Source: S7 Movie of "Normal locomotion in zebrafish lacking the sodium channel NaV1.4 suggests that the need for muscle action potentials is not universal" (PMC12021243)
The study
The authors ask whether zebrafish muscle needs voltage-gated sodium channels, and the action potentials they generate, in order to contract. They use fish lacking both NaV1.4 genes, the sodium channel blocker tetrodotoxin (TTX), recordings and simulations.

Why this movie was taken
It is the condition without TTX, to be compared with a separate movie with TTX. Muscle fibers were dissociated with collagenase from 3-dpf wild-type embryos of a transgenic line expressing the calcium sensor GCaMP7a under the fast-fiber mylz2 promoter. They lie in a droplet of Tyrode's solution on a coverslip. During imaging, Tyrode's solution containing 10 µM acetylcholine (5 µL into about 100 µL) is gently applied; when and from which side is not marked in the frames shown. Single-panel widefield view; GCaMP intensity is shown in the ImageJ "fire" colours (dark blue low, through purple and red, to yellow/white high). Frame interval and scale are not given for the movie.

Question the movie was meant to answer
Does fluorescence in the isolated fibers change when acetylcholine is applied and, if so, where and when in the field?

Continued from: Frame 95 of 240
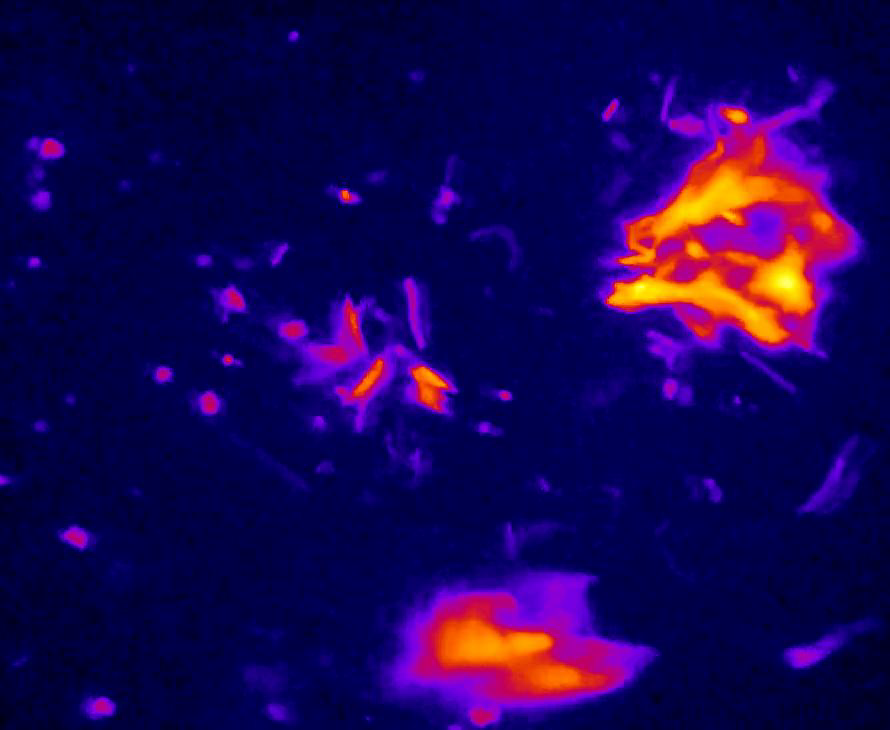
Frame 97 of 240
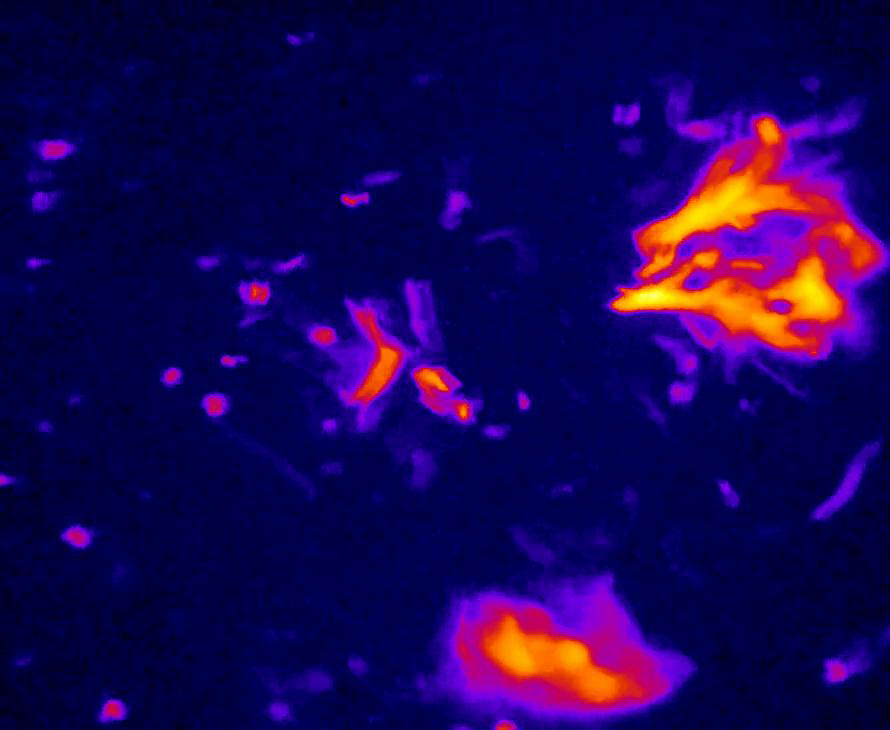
The fibers stay calcium-loaded while the flow reverses and stretches the tangled mass again, and the one new responder on the far side keeps gaining. The short fiber beside a small compact body, just visible at frame 95, is about twice as bright by 96–97 despite blur, so calcium is rising there.

The tangled mass folds further inward at 96; then its outer arc and upright fiber swing outward by 97, while the tip of the lower strand facing the central cluster barely moves, so that end is probably anchored. The strand lengthens with GCaMP7a still high, so the compaction was more likely drag than active shortening followed by relaxation.

In the central cluster, the bright body leaves the forked pair once more and shows as a small bright spot at its far end. On the other side, fibers that looked dim and smeared at 96 meet the bright fiber in a bent shape at 97. Their dimming and recovery within two frames, in step with movement, fit blur and overlap better than a fresh calcium transient.

The lower-edge mass is swept the same way, while the most distant compact bodies move little. Sustained nicotinic drive or calcium overload remains possible.

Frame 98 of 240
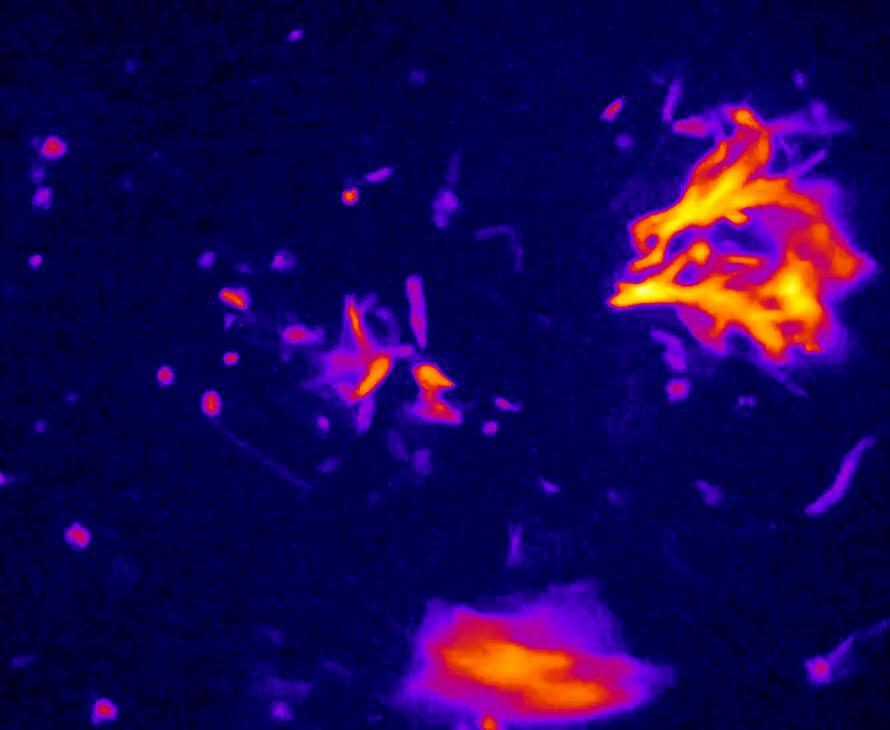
The fibers keep their calcium load as the flow swings back, with no clear new recruitment in this single-frame step. The lower-edge mass, the loose central fibers and the upright fiber of the tangled mass all move the same way, while the inner tip of the lower strand stays put, as expected of an anchored end. Fibers within the tangled mass look more distinct with GCaMP7a still high, so sharper focus explains this better than new calcium release.

In the central cluster, the bent bright fiber separates into a slender limb and a shorter bright piece, and the body beyond the forked pair folds back beneath it. Their altered signal follows this rearrangement and does not establish calcium reuptake.

Several compact bodies that were stretched or doubled at 97 are now round or rod-shaped, including well-attached ones, so motion blur may account for some shape changes I earlier attributed to tumbling.

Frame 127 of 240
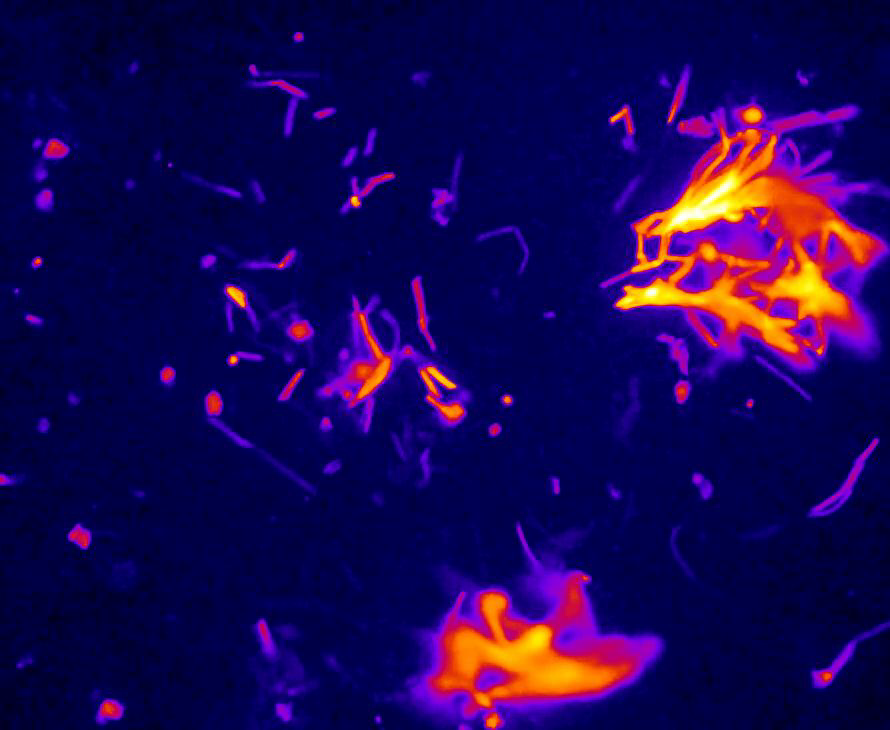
Calcium release is now spreading through isolated fibers on the side of the field farthest from the tangled mass, and the fluid finally becomes still enough to trust it. A fiber beyond a small compact body emerges at 99–101, and a short oblique fiber beside the central cluster at 107–108. Movement has largely settled by about 115. After that, fibers light up in place: a pair near the far upper edge is faint at 117, distinct by 122 and stronger at 127; a thin fiber between these areas emerges last, along with a short one at the outermost edge.

Neighbouring bodies stay sharp and nearly constant, so calcium is likelier than refocusing. The order, from the tangled mass through the central cluster to the far side, fits acetylcholine spreading across the droplet, probably by slow mixing and diffusion, though sensitivity may also vary.

The newly lit fibers keep their length, so contraction remains unproven. The tangled mass shows no decay yet, consistent with sustained nicotinic drive or slow calcium clearance. The clearer fibers in the lower-edge mass mostly reflect settling into focus.

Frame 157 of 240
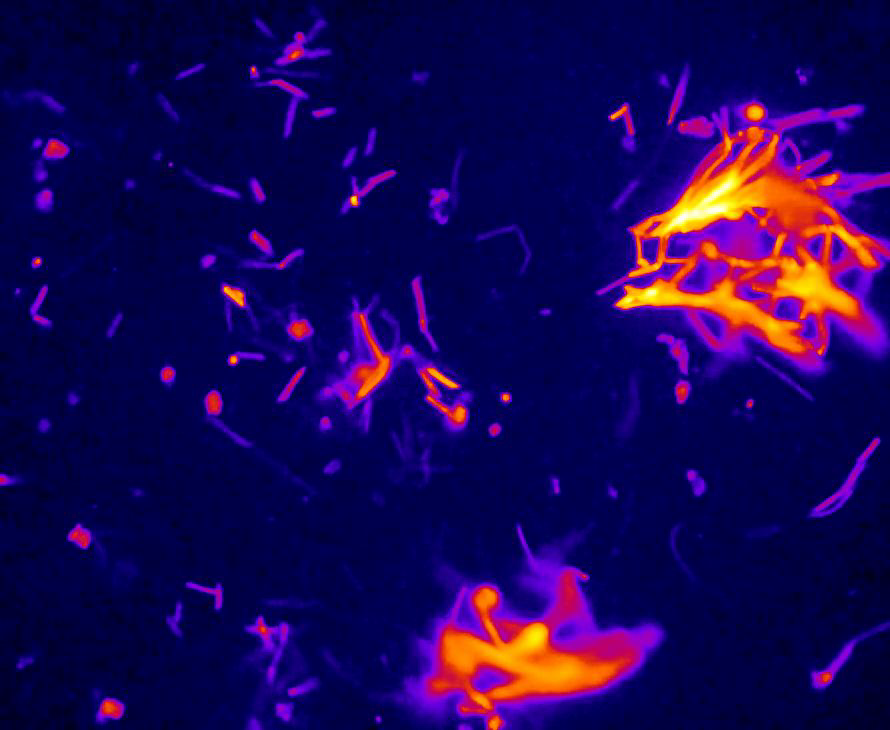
Calcium release keeps recruiting isolated fibers, including at the edge farthest from the tangled mass, while some early responders start to dim. A short fiber beside the central cluster, absent at frame 127, gains GCaMP7a signal by 132–137 and is strong by 142. A lower group on the far side follows by 137–142, and the small upper-edge group grows over the same period. One arm of a T-shaped pair appears by 137–142 and the other by 147. At the outermost edge, the short fiber already lit at 127 is joined by a second at an angle to it at 147–152, and a curved fiber nearby becomes visible at its outer end by 152.

These fibers are widely separated, so a signal passed between touching cells cannot explain the sequence. It strengthens the case for acetylcholine arriving through the bath, with local differences in sensitivity. Steady neighbouring bodies argue against a global focus change, though some fibers may have settled into view.

The new responders show no clear shortening once visible. The bright fibers of the central cluster lose roughly a tenth of their signal and the tangled mass only a few percent, while steady compact bodies hold, so calcium is probably starting to be cleared or drive to weaken. A thin fiber trailing from a compact body fades toward its far end, but calcium decline there cannot be separated from defocus.

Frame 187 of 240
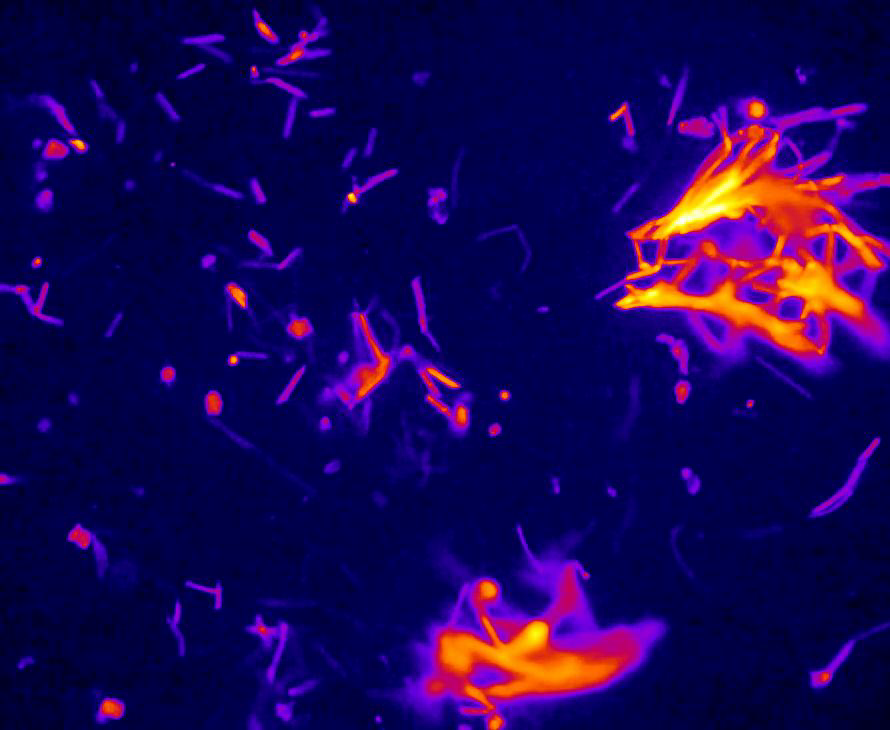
Calcium release is still recruiting isolated fibers on the far side, while fibers that responded earlier slowly dim. A fiber joins the bent one at the far edge by frame 172, and others emerge in the upper group from about 162 to 177. A small body beside a steady compact one is faint at 172, distinct at 177 and among the brightest isolated signals by 187. So compact, bright bodies are not all calcium-loaded from the start, although no extended fiber is seen shortening into this one.

Above it, a curved fiber visible mainly at its outer end gains signal along the rest of its length by 187. A propagated action potential would normally cross a fiber in milliseconds, so this gradual extension probably reflects slow calcium spread or overload, a second fiber, or settling into focus.

The tangled mass falls by a few percent over these 30 frames, the central cluster by about 15%, and an oblique far-side fiber that had peaked near 127 by about a fifth. Steady compact bodies do not fall with them, so calcium clearance or receptor desensitization is likelier than a general loss of light. Late acetylcholine arrival still best explains the new responders, but delayed loss of calcium control in damaged fibers deserves weight.

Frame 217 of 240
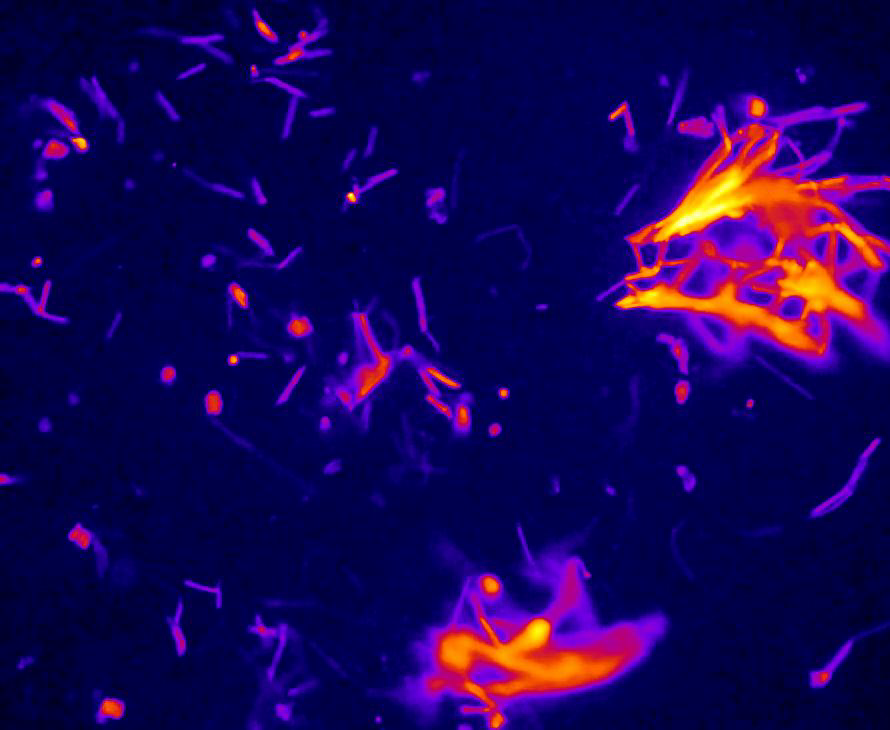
Recruitment is levelling off, and most fibers already recruited are slowly losing signal while only a few on the far side still gain. The curved fiber that was filling in at frame 187 strengthens along its shaft by 192, then stays roughly level. A neighbouring pair of thin fibers becomes fuller by about 202, a strand in the upper far-side group extends over the same period, and a slender fiber in the lower far-side group is brighter at one end by 217. These fibers barely move, so calcium is a likelier cause than drift, though settling into focus could add to it.

Fewer late responders suggest that acetylcholine is approaching even mixing or that most responsive fibers have already been recruited. The tangled mass stays the brightest structure but has dimmed by roughly a tenth since its peak, and the central cluster and the first far-side fibers have lost a quarter or more. Steady compact bodies are unchanged, so this is not a general loss of light. Nicotinic receptors usually desensitize under prolonged agonist, which could let calcium clearance slowly gain; the slowness suggests that clearance is weak or some drive persists. No isolated fiber clearly shortens, and small shifts in the lower-edge mass fit settling.

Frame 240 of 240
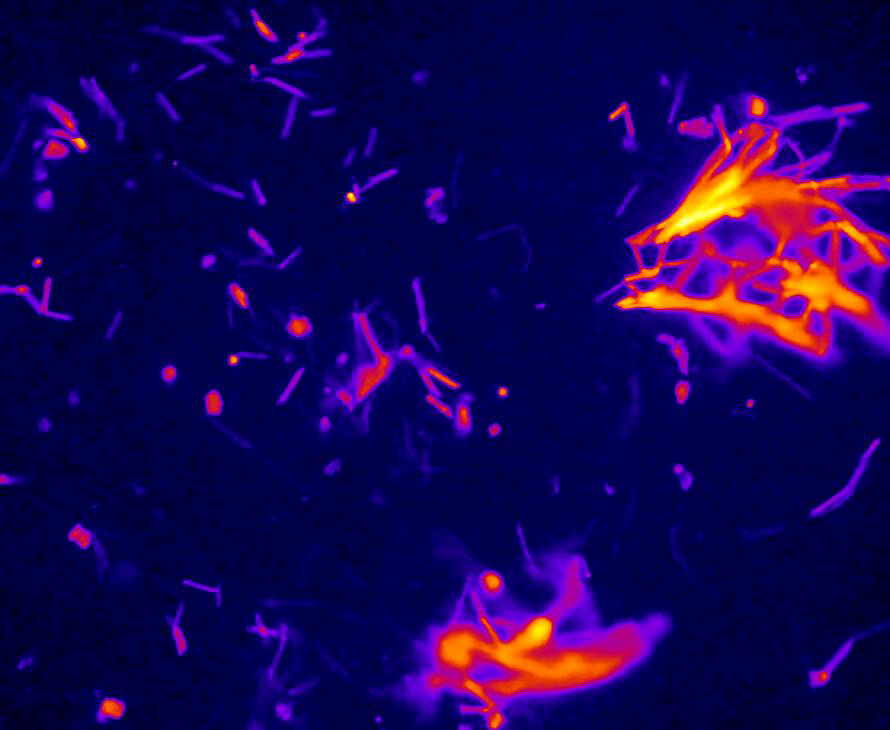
Recruitment has nearly stopped, and the fibers as a group are now slowly losing calcium signal. By frame 240 a dim fiber emerges at the edge farthest from the tangled mass, another beside the compact body nearby, and a strand in the upper group fills in. These may be the last responders, though settling into focus is possible at such low intensity.

The tangled mass keeps its branched shape and remains the brightest structure, but it continues the decline that brings it about 15–20% below its peak. The central cluster and the first far-side fibers are down by about a third or more, and the lower-edge mass by roughly a fifth. Steady compact bodies hold their signal in the same light, and fibers fade by different amounts, so bleaching or a global focus change is unlikely to be the whole cause; slow calcium clearance as nicotinic receptors desensitize is a good candidate. The thin fiber trailing from a compact body fades further, with focus still a possible cause.

Overall, GCaMP7a rises after the fluid disturbance, first in the tangled mass, then the central cluster and finally the far side. That fits acetylcholine spreading through the bath, but fiber damage by flow or handling is not excluded. Contraction remains unproven, and only the TTX comparison can test whether sodium channels are needed for this calcium response.

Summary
Acetylcholine can depolarize a muscle fiber through nicotinic receptors. NaV1.4 may amplify this into an action potential, and Cav1.1 coupled to ryanodine receptors then releases stored calcium, which GCaMP7a reports. The dissociated fibers began with low calcium: extended strands stayed faint through frame 35, while some compact bodies were already bright. Fluid movement, probably the application, began at about frame 36. Calcium rose first in the lower strand of the tangled mass (43–48), then in the central cluster (49–61) and the mass's upper bundle (62–72), while the lower-edge mass also brightened and drifted. Isolated fibers beside the central cluster and below the tangled mass joined at about 75–86. Repeated surges, largely over by about frame 115, dragged and folded fibers, adding blur and overlap. Isolated fibers lit up across the far side, a few from 94–108 and many more in the stiller field through 187, with few additions by 217–240. Signal then declined slowly: by the end the tangled mass was about 15–20% below its peak, the lower-edge mass about a fifth, and the central cluster and first far-side fibers about a third or more, while steady compact bodies held. Receptor desensitization with slow calcium clearance could explain this. Contraction was not established.

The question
Yes, fluorescence rises in many fibers after the fluid disturbance that probably marks application. It starts in the tangled mass (43–51), extends to the central cluster (49–61, with late members at 75–86), and reaches isolated fibers from about 75, those across the far side mostly at 94–187. The stiller later field is the best evidence that local gains are not just motion, because neighbouring bodies stay nearly constant; some settling into focus remains possible. The movie answers where and when clearly in frames, but the cause only partly: application is unmarked, and there is no vehicle-only control. By itself it cannot show whether sodium channels are required. In the companion movie with 1 µM TTX, many extended fibers also light up in a sweep across the field and then decline, so sodium channels are probably not needed for this response; amplitudes cannot be compared because the preparations differ. This agrees with adult zebrafish fast fibers, whose calcium transients to field stimulation resist TTX (PMC12604801).

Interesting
1. Calcium signal in the tangled mass outlasts its onset by nearly 200 frames, falling only slowly, while other fibers fall faster. Receptor desensitization with weak clearance, residual drive or differing fiber health could explain this. The decline is clear, the cause uncertain. Wash out acetylcholine or add a nicotinic blocker near the peak, and check membrane integrity with propidium iodide.

2. One far-side fiber brightens gradually along its length (about 172–192), apparently too slowly for a propagated action potential. It could be a slow calcium wave or overload. Confidence is low, since the frame interval is not given and defocus or a second fiber could mimic it. Use timed confocal imaging with a calcium-independent membrane label, with and without ryanodine receptor block.

3. Newly lit isolated fibers stay extended despite raised calcium. Their calcium may be too low for much force, their myofibrils may be damaged, or adhesion may resist shortening. Confidence is modest: many were invisible beforehand, so early shortening could be missed. Track length with a membrane label or sarcomere imaging, with and without a myosin inhibitor.

